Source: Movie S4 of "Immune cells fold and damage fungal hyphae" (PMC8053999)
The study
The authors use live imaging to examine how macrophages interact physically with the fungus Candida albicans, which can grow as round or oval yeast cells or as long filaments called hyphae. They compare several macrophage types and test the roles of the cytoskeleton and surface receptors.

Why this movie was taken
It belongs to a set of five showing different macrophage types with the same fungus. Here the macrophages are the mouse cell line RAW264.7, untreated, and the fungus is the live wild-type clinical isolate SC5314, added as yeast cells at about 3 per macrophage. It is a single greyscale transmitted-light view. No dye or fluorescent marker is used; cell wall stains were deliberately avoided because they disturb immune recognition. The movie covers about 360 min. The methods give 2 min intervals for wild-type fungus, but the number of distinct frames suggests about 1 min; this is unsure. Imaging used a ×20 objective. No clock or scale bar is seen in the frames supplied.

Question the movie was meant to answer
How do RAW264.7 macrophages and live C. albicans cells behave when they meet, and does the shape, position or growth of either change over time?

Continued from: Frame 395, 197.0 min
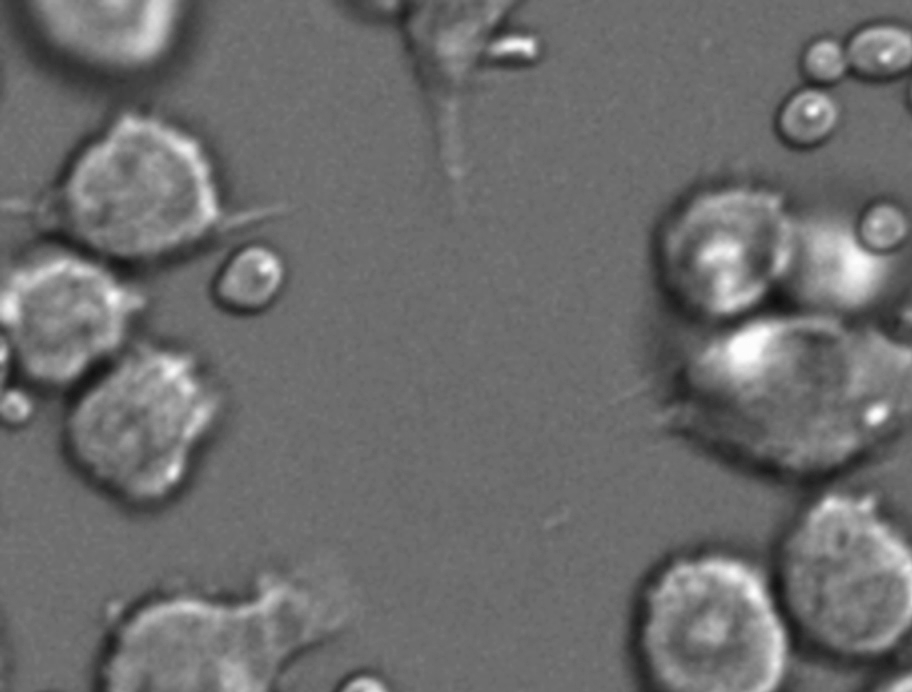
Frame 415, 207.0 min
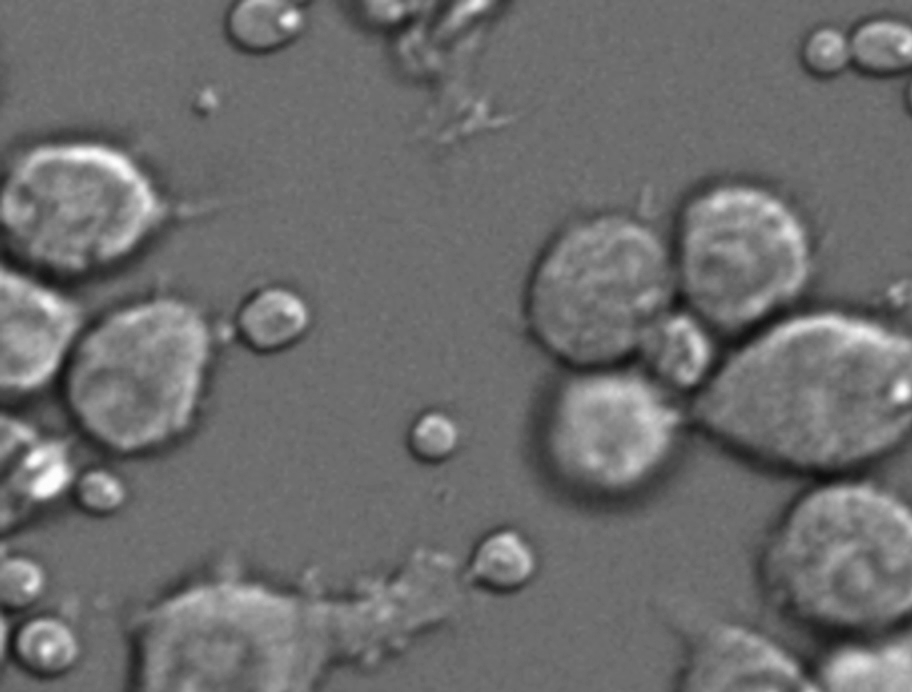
The macrophages are making fine contacts with yeasts before any uptake, which the second pass shows better than my first. The lowest chain cell elongates alongside the oval yeast at 200.5 min and extends a spike toward it by 203.5 min. As the cell rounds again, a thin link or small knob still bridges the gap through 207 min. This is probably a filopodium-like tether, and could be the origin of the narrow neck seen before that yeast's later capture, although a tiny bud would look similar.

The lower-left macrophage drives its lamella outward until about 205.5 min, and the yeast ahead of it shifts the same way. The tip may be nudging the yeast rather than pulling it in. The point on that yeast appears during this near-contact, so macrophage membrane remains as plausible as a germ tube.

One correction: at least two suspended macrophages settle here, not just one, coming into focus at 203.5 and 205.5 min. The lower one blurs again by 207 min, so its adhesion is probably still weak. The small body wedged between them remains unidentified.

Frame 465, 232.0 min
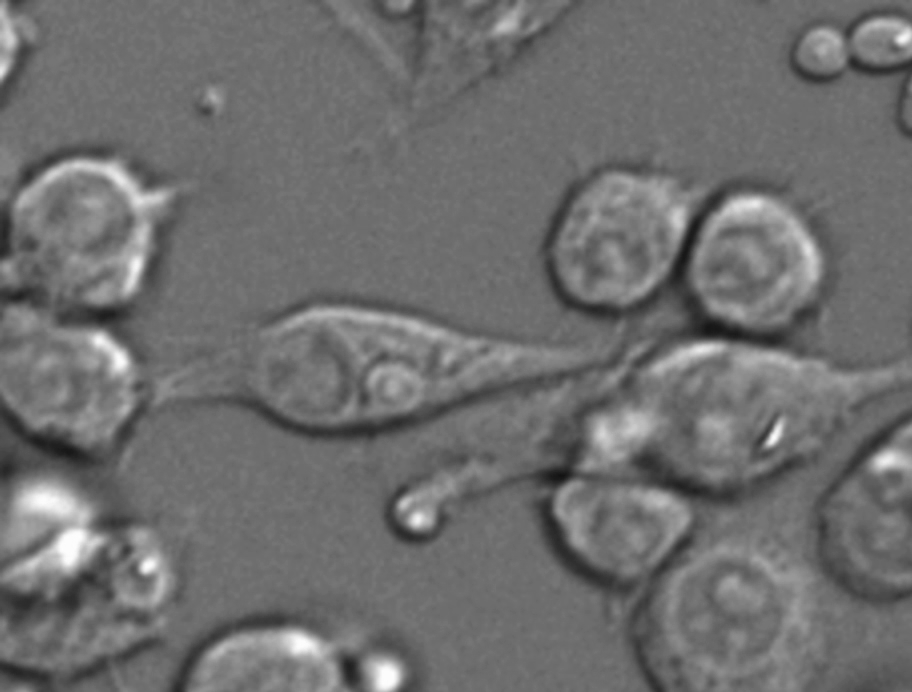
The macrophages now catch yeasts on thin tethers and then haul them in, and the yeasts germinate as this happens. By 211 min the lowest chain cell holds its yeast on an arched process that lifts it out of focus. The yeast stays at the end of a neck until about 227 min. A germ tube points away from the host by 224 min, so the neck on the opposite side is macrophage rather than fungus. The yeast body then moves through the leading process, tube trailing, to sit beside the nucleus by 230–232 min, probably in a phagosome. Slow actin-driven closure followed by faster inward transport would fit. The lower-left cell is quicker: a fine curved process lies beside a lifted yeast at 215.5 min, and two yeasts lie in round compartments by 219.5 min.

The central yeast's projection keeps one direction and lengthens steadily until faint fibres from the right-hand macrophages meet it at 219.5 min, which supports a germ tube. Only then does the yeast lift and swing about, so the flexibility probably belongs to the membrane that has taken hold. The lower macrophage's yeast follows its retracting arm, so adhesion now fits better than nudging. The upper-right pair stays unchanged.

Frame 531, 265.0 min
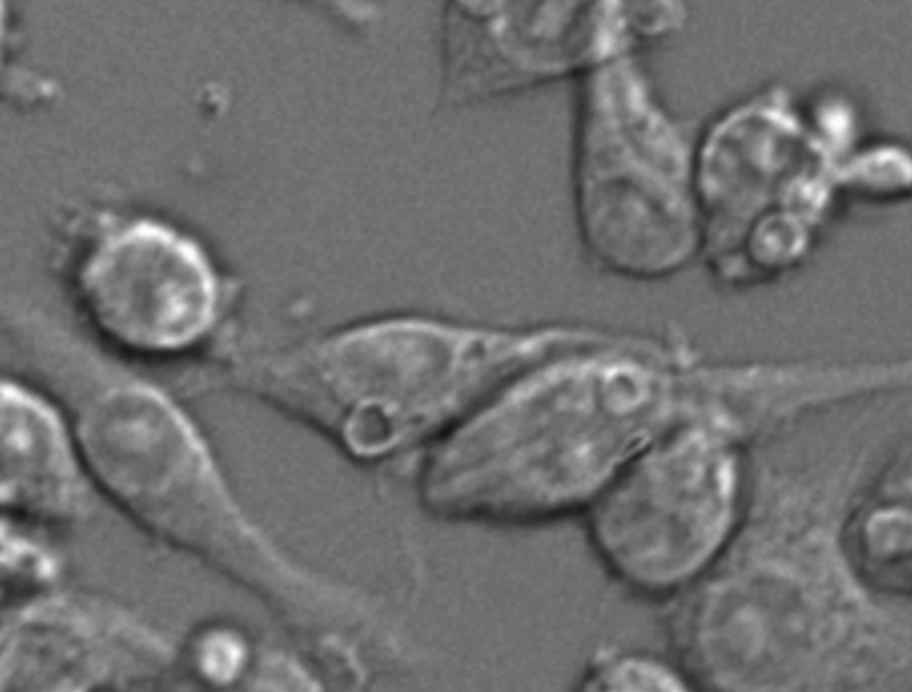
The macrophages now turn from holding yeasts to internalising them, and touching a yeast does not by itself decide capture. Of the two rounded macrophages, one polarises by 248.5 min and brings its tip beside the upper-right yeasts, yet ends up against the upper macrophage without visibly taking them. The other stays round through 254 min, reaches the yeasts by 259.5 min, and holds one in a round, phagosome-like compartment by 265 min, with others still at its ruffled margin. Its cup probably closed within minutes.

The central yeast is held at the sheet's tip until about 252 min, while a blunt rod beside it lengthens, as a germ tube would. Cytoplasm then surges past it and a tapering process covers the rod, so the yeast travels to the opposite end of the cell probably with its tube enclosed, consistent with actin wrapping followed by inward transport.

The oval yeast's body stays round inside its host, but its neck tapers into a parallel-sided band that runs along the leading process, clearest at 254–255 min. Its hypha therefore probably grows along the cell's own long axis, before the host is visibly deformed.

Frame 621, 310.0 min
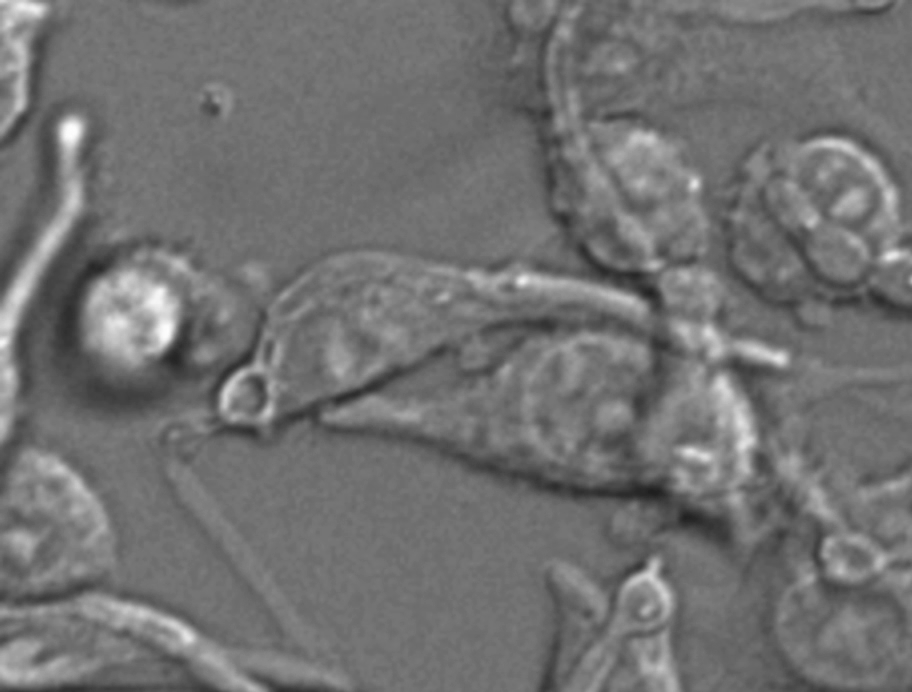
The enclosed fungus now reshapes its host from within. In the upper central macrophage, the yeast shifts to one pole by 272.5 min, and parallel internal lines lengthen along the cell from 280 to 302.5 min while the host becomes slender. By 307 min yeast, a short pinched link and hypha form one chain along the cortex, and by 310 min the bowed line aligns with the blunt rod at the far end. Continued wall growth inside a confining membrane would produce this bow, with the host stretching rather than visibly rupturing. The yeast starts to swing round its link by 310 min, so bending begins at that joint.

The pear-shaped macrophage shows the same growth more simply: its straight internal hypha reaches the cell margin by about 275 min and pokes beyond it by 282–285 min. The yeast at the lower-right macrophage projects a straight rod by 280 min, supporting germination there. The upper-right macrophage spreads after 287.5 min and holds several oval bodies by 310 min, probably further uptake of the yeasts at its margin, none with a clear long filament. The left-edge hypha mainly swings sideways between 302.5 and 310 min.

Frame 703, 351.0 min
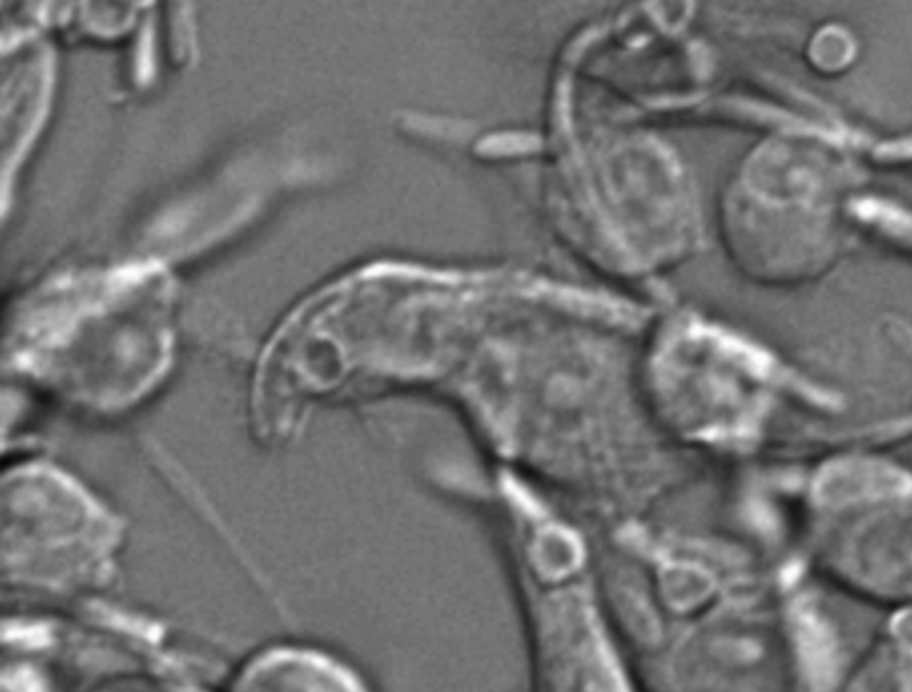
The macrophage folds its prey in two steps, and the frames show the order. First the yeast turns round the pinched link: it stands at about a right angle to the hypha at 315–316 min and is drawn back into the host by about 317 min, while the hypha's yeast-side end remains at the pole as parallel lines. The rod's free tip still moves outward until about 330.5 min. Then, from about 341 to 351 min, the pole itself bends into a hook. Growth and bending may thus overlap and then give way to each other: wall extension stretches the host, while actomyosin contraction probably folds the filament, first at its narrow joint and later along its length.

The neighbouring macrophage stretches across the rod by 323.5 min, then draws its body back onto the crossing, so it could add bending force. The rounded macrophage touches the pole during the first fold, and its body separates as the hook forms, leaving only a faint strand; losing most of that contact may have freed the pole.

The lower yeast carries only a small knob while a separate blunt rod lies beside it at 310–317 min, so that rod need not be its germ tube.

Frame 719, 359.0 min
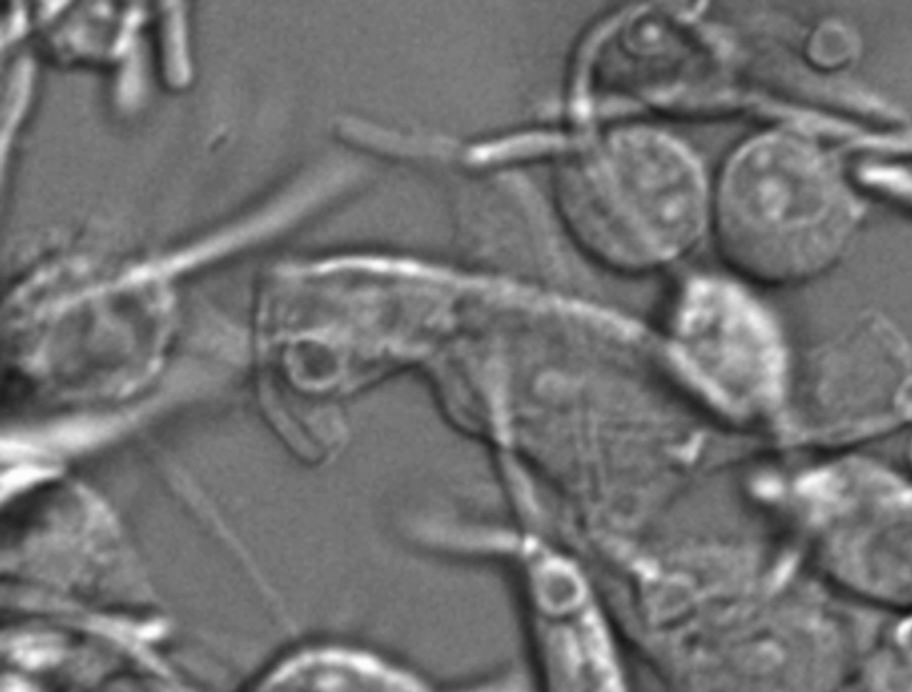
The host now turns its gradual bend into a sharp fold. The hypha stays smoothly bowed around the yeast-bearing pole through 356.5 min, then forms a near-right-angled corner by 359 min, with a parallel-sided, round-ended segment below it: the hypha's yeast-side part, with the folded-back yeast alongside. Such a late, fast change suggests a kink giving way under sustained actomyosin load, perhaps at a weaker site such as a septum, though no septum can be seen.

The neighbouring macrophage uncovers the rod by 355 min, before the corner forms, so its sitting on the crossing is not needed for this last step. The rod's free end then moves inward, as if the filament were being drawn toward the host. At the pole, the faint bridge from the left-hand macrophage thickens by 357.5–359 min, so it could add tension.

Of the two filaments from the upper group, the inner one creeps outward evenly, as growth would. The outer one holds still until about 355 min, then slides out much faster, so tilt or pulling is likelier than wall growth.

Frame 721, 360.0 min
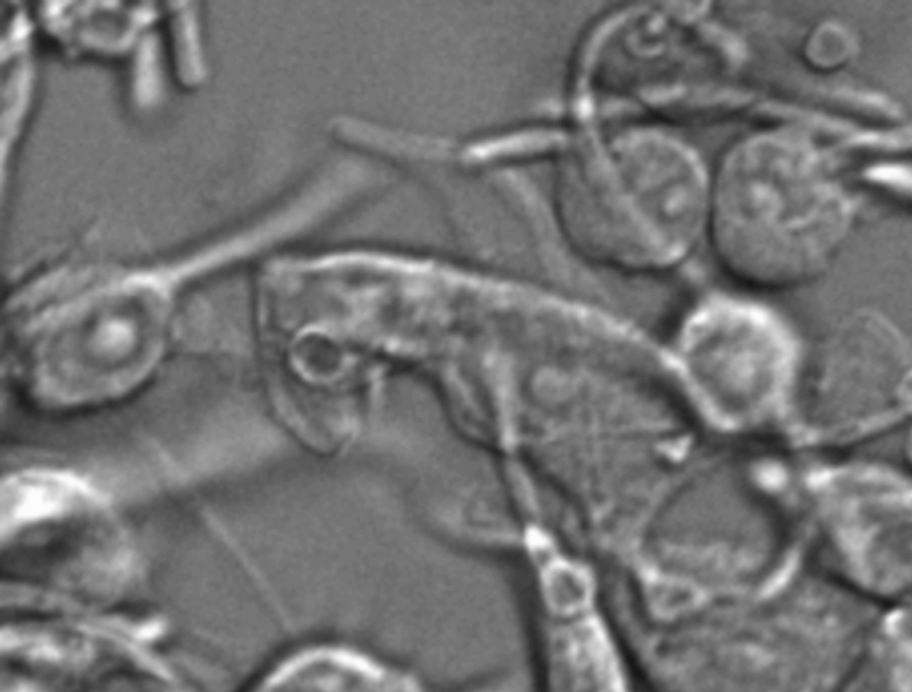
The fold in the hypha holds, so it is not a momentary twist, while the macrophages around it keep remodelling. The corner stays sharp at the yeast-bearing pole. The yeast-side segment below it now tapers to an angular end, and thin membrane closes much of the gap back toward the folded-back yeast, so the host is probably drawing its surface around the folded arm. That webbing hides whether yeast and hypha are still joined.

The faint bridge from the left-hand macrophage persists. The thicker process below it swings off the pole and flattens into a broad, out-of-focus sheet, so steady pull from that process is not needed to hold the fold. The left-hand macrophage smooths and shows its nucleus and nucleolus, and the neighbouring cell rounds up, consistent with cortical contraction.

The blunt side rod beside the lower yeast blurs into a lobed outline, so at this stage macrophage membrane is as likely as a hypha, though loss of focus could do the same. The upper filaments barely move.

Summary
RAW264.7 macrophages capture germinating *C. albicans* by probing, tethering and drawing in yeasts, probably using actin wrapping and actomyosin contraction, while the fungus grows by adding wall at hyphal tips. The scene restarts at about 181 min, and 181–360 min repeats the same period with the frames in between. One pass has 361 frames; at 1 min per frame, true elapsed times are about double those given here. At first the fungus is yeast, apart from one rod of uncertain origin. Macrophages spread and retract, often touching yeasts without taking them. Germ tubes appear from about 26 min. Between about 30 and 86 min, several yeasts are held on necks or sheets and then move into round, phagosome-like compartments; the best-followed one enters at about 47–50 min with a short germ tube trailing. Its hypha then lengthens inside the host, which stretches from about 91 min, and the tip passes beyond the host's original outline by 150 min. The hypha is folded twice: at its joint with the yeast from about 126 to 137 min (replay to 317 min), then nearer its middle, as a hook from about 161 min that sharpens to a corner near 178 min (replay 359 min).

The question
The movie largely answers the question. Uptake does not stop growth here: a yeast with a short germ tube goes in, its hypha grows many times longer inside, and by 180 min many filaments lie among and within cells. Macrophages change from rounded to spindle-shaped, stretched or hooked, without clear lysis in view. The fungus changes shape too, since yeast and hypha go from nearly in line to a sharp angle, and the hypha is then bent into a corner. Without a membrane or wall marker, internal position, whether yeast and hypha stay joined, and the source of force remain inferred. Most of the folding evidence is one host, and the second pass is not a replicate.

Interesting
1. Capture seems to have two stages: a yeast hangs on a neck (about 30–47 min; replay 211–227 min), then moves quickly beside the nucleus. That hold is roughly half an hour of true time, whereas J774 macrophages took in most live yeasts within 15 min of contact (PMC3305454). Cup closure, tether retraction or the germ tube itself may limit uptake. I am fairly sure of the sequence, not of the mechanism. Membrane and actin reporters, with receptor blocking or myosin inhibition, would test it.

2. The first fold falls at the pinched link between yeast and hypha, and the second, much later, within the hypha. The narrow joint may simply be the weakest point; the second corner could be a kink at a septum. Confidence is high for the first fold's site, moderate for the corner and low for the septum. A fungus carrying a GFP-tagged septin or other septal protein, imaged in 3D with and without host myosin inhibition, would show where it bends and whether host force is needed.

3. The host elongates around its growing hypha and stays motile. In other work, phagosomes holding *C. albicans* enlarge by inserting lysosomes (PMC7713255), which may delay rupture here, but damage could be invisible. Confidence is moderate for the stretching and low for intactness. A membrane-impermeant DNA dye and a phagosome-leak reporter, followed for longer, would test it.

